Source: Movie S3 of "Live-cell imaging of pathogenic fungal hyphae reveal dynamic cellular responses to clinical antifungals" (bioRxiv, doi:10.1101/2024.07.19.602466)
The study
The authors grow hyphae of Aspergillus fumigatus and Candida albicans in microfluidic chambers at 37 °C, perfuse clinical antifungals (caspofungin, which acts on the cell wall, or AmBisome, which acts on membrane ergosterol) and film the hyphae.

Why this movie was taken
It is a close view of A. fumigatus (ATCC 46645) expressing cytosolic YFP, in RPMI-MOPS with caspofungin at the minimum effective concentration (0.5 µg/ml). Left panel: cytosolic YFP fluorescence in grey (brighter means more signal; stacks of 7 slices 3 µm apart were projected). Right panel: the matching DIC image. The authors' yellow arrow in DIC frames marks a feature they follow. The printed clock gives decimal hours in caspofungin, from 2.50 to 5.50 h; 13 frames, 15 min apart. A white scale bar is drawn at lower right; its length is not stated for this movie (10 µm in several others).

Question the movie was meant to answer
How do the shape, the fluorescence and the DIC appearance of the hypha and its immediate surroundings change over time in the drug?

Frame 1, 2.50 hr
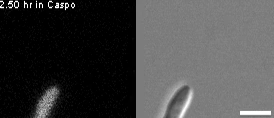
This is the end of an *Aspergillus fumigatus* hypha, a walled tube that normally extends only at its tip. In filamentous fungi, motors carry secretory vesicles along the cytoskeleton to the apex, where they add membrane and wall-building enzymes. These include Fks1, which spins β-1,3-glucan into the new wall, alongside chitin synthases. Turgor pushes the soft apical wall outward, and cross-linking stiffens it behind the tip, so synthesis and yielding must stay balanced.

Caspofungin blocks Fks1, so the experiment asks what happens where wall is newest and thinnest. At the minimum effective concentration, *A. fumigatus* is known to become stunted and abnormally branched, and some tips burst, but the colony often survives. Cytosolic YFP tests integrity: a sealed cell keeps it, whereas a ruptured membrane would let it escape.

After 2.5 h in drug, this apical compartment is still intact. YFP fills it almost to the apex, the medium ahead carries only background noise, and DIC shows a smooth, continuous, gently tapered outline with no bulge or expelled material. The wall and membrane are therefore still containing the cytoplasm, although glucan synthesis is probably already impaired. One frame cannot show whether the tip is still extending.

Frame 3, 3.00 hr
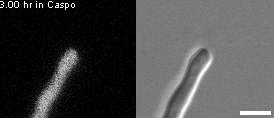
The hypha is still growing at its tip, so apical secretion and turgor still work at 3 h in drug, but growth is losing speed and focus. In the first quarter hour the apex advanced about one scale-bar length, laying down a tube narrower than the older hypha behind it. In the second it advanced only about a third as far, while the apex widened into a blunt, rounded end, leaving a slight waist behind.

Growth has therefore shifted partly from elongation to sideways expansion. Probably, wall short of β-1,3-glucan stiffens too slowly and yields sideways to turgor, or vesicles are being delivered over a broader area; neither cause is visible here. A wider tip also carries more wall tension at the same turgor, which would raise the risk of rupture.

So far the tip holds: YFP fills the swollen apex, none is evident outside, and the DIC outline is continuous.

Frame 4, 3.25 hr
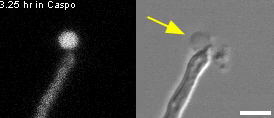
The weakened apex has burst, and turgor has driven cytoplasm out through the breach. A rounded body full of YFP now sits just beyond the tip, where the arrow points, while the hypha behind it has dimmed markedly and looks granular in DIC. The swollen end has collapsed to a narrower, ragged point, as expected if the wall relaxed once pressure was lost. This supports the idea that the new wall could no longer bear turgor, probably because it lacked β-1,3-glucan.

Freely released YFP should diffuse away within seconds, so the compact sphere is probably enclosed by membrane that was pushed out or resealed. Its greater thickness may explain some of its brightness. A second clump beside the tip shows in DIC but has no detectable YFP, so it may be organelles or leaked cytoplasm that did not reseal.

The hypha keeps some YFP, so it did not empty completely. Septal plugging may limit losses farther back, but no septum is visible here.

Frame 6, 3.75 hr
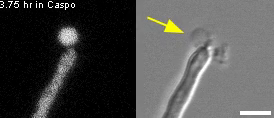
The hypha is retaining cytoplasm again and refilling, so the burst did not kill this compartment. Its YFP rises steadily over the half hour, from about half to nearly four-fifths of the pre-burst level, and again reaches the end, while the expelled sphere, a useful internal reference, keeps almost exactly the same brightness and size. A change in illumination therefore cannot explain the recovery. An open wound would lose soluble YFP, so continuous membrane has probably closed the breach.

In DIC, the cytoplasm is less granular, the end is rounder and the YFP column has widened, suggesting that turgor is returning. YFP probably comes from cytoplasm flowing forward from behind, new synthesis, or both; because YFP is pH-sensitive, recovery from acidification could also contribute.

The sphere's stable YFP supports a membrane-bound body. YFP dips where it meets the hypha but does not fall to background, so the two lie in contact and a thin connecting neck cannot be excluded. Their independent brightness nevertheless suggests that little cytoplasm is exchanged. The clump still shows no YFP, and clear regrowth is not yet evident.

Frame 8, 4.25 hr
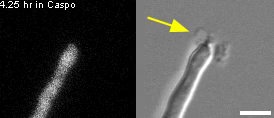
The expelled body has lysed, while the hypha behind it keeps its own contents. Between 3.75 and 4.00 h the sphere lost all detectable YFP, leaving only a smaller, irregular ghost in DIC. Bleaching cannot explain this, since the hypha brightened slightly under the same illumination, and the collapsed outline argues against simple quenching of YFP by acid. Probably its membrane, with no load-bearing wall and limited metabolic support, failed and let the soluble YFP diffuse away.

The hypha lost no YFP when the sphere emptied, which strengthens the view that their cytoplasms were already separate and that the tip has its own seal. Refilling has slowed: YFP is now about 85% of the pre-burst level, brightest in the broad shoulder just behind a narrow, pointed apex. By 4.25 h the cytoplasm looks smoother in DIC, consistent with returning turgor and cytoplasmic supply. Neither the width nor the tip position has measurably changed relative to the clump beside it, so this is late refilling within the existing outline; polarized growth has not resumed.

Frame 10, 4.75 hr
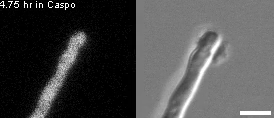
The hypha has resumed growth from the damaged end, so its seal now holds enough pressure to extend a new tip even with caspofungin present. Between 4.25 and 4.50 h, a rounded apex narrower than the swollen region behind it pushed forward by about a quarter of a scale bar. It advanced about as far again by 4.75 h while broadening. YFP fills the extension to its end and has become more even along the hypha, without dimming behind, so this is more than cytoplasm shifting into a stretched tip.

Sustained, directed extension suggests that vesicle delivery to the apex has been re-established, although this is still slower than the burst of growth before rupture. Residual glucan synthesis and compensatory chitin, known from other work on echinocandins, probably support the new wall. The frames cannot show whether the old wall was remodelled or a new tip grew through the breach.

The ghost of the expelled sphere is no longer distinguishable, either dispersed or overgrown, while the YFP-negative clump persists beside the lengthening flank.

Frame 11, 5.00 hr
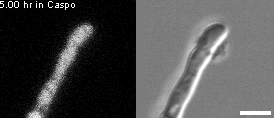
The regrown tip is extending slightly faster, advancing about a third of a scale bar, while also broadening into a blunt club. Because the old shoulder and the YFP-negative clump stay in place as the apex moves past, the hypha is adding wall at its end rather than sliding forward. A waist now separates the new segment from the older hypha, near where the tip burst.

YFP fills the club to its edge with none detectable outside, so the seal holds. The club is about as wide as the apex that preceded rupture: polarity has returned, but caspofungin probably still leaves new wall too compliant to restrain sideways swelling.

Farther back, a dim YFP gap matches an oval body in DIC, probably a vacuole excluding cytosolic YFP. Behind it, at the base of the view, a rounded region has become much brighter in YFP and now bulges past one flank of the hypha. This could be a branch starting, an overlapping hypha, or a new hypha growing inside the old one, which is reported in *A. fumigatus* under caspofungin [PMC4576100].

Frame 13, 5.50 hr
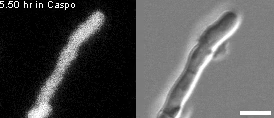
The regrown tip is keeping up polarized growth, so caspofungin at this dose has injured the hypha without stopping it. The apex advances another half scale bar over the half hour, at a roughly steady pace. Its own shape and width do not change: the club has lengthened into a cylinder about as wide as the swollen tip before rupture. The new wall therefore now holds its width under turgor, although it is set wider than the waist behind it. YFP reaches the end with none visible outside. The waist and YFP-negative clump stay in place, so the extension is new wall added at the tip, probably supported by residual glucan and compensatory chitin.

Farther back, the dim YFP gap fills in as the oval body disappears from DIC, favouring a mobile or remodelled vacuole. A thin, fixed cross-line in DIC between there and the waist may be a septum, also faintly present at 5.00 h; YFP is similar on both sides. Septa are known to form behind burst tips in *A. fumigatus* under caspofungin [PMC4576100].

At the base of the view, the brighter YFP region enlarges and now protrudes past both flanks, matched by a blurred DIC edge. This is probably an emerging branch or branches; neighbouring hyphae in another movie of this study branch at similar times in drug, though an overlapping hypha is possible.

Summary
A hyphal tip grows by adding membrane and new wall at its apex while turgor pushes outward, so the newest wall must stiffen as fast as it is stretched. Here caspofungin, known to block β-1,3-glucan synthesis, probably tipped that balance. Between 2.50 and 3.00 h the tip extended, slowed and widened. By 3.25 h it had burst: a YFP-filled sphere lay outside, a YFP-negative clump lay beside the tip, and the hypha was granular with about half its YFP. The hypha did not empty. By 3.75 h its YFP had recovered to nearly four-fifths, implying a resealed membrane, whereas the sphere lost its YFP between 3.75 and 4.00 h and shrank to a ghost. By 4.25 h refilling had slowed and the tip had not measurably advanced. Growth resumed from the damaged end by 4.50 h, formed a broad club by 5.00 h, then lengthened at unchanged width to 5.50 h. A probable septum and branch appeared farther back.

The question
The hypha changes from a smooth, YFP-filled tube (2.50 h) to a ruptured, dim, granular one with expelled material beside it (3.25 h). It then refills, the expelled sphere lyses (3.75–4.25 h), and it regrows past the persistent clump (4.50–5.50 h), keeping a waist near the breach. The movie answers this descriptive question clearly for one hypha, with rupture and survival best shown at 3.25, 4.25, 4.75 and 5.50 h. It answers the mechanism only partly. The breach and its sealing fall between frames and the wall is unlabelled. No untreated hypha is shown here, but in the study's Movie 1 a drug-free colony keeps extending with no evident tip bursts while a caspofungin colony bursts repeatedly, which supports the drug as the cause.

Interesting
First, the expelled sphere held YFP for at least half an hour, then lost it within one 15-minute interval. It may be a wall-less, membrane-bound cytoplast that fails osmotically. Lysis is not inevitable: in Movie 1 one such body stayed fluorescent for more than four hours beside a hypha whose tip did not regrow. I am fairly confident it was membrane-bound, less so about why it failed. A membrane dye, a nuclear marker and osmotic support such as sorbitol would test this.

Second, YFP recovered well before growth resumed, so sealing and refilling may precede rebuilding of apical polarity. A burst hypha in Movie S2 shows the same order, but the YFP's source is not known. Photoconverting a cytosolic protein farther back would separate inflow from synthesis; tagged vesicle, Fks1 and chitin synthase markers would time apical repair.

Third, a cross-line and a basal YFP-rich bulge appeared late, perhaps a new septum limiting future losses and a branch. Septa behind burst tips are known under caspofungin [PMC4576100], and neighbouring hyphae in Movie S2 branch at similar times. Confidence is moderate for the septum and low to moderate for the branch, since overlap is possible. Calcofluor staining, a Woronin body marker and a wider field would help.

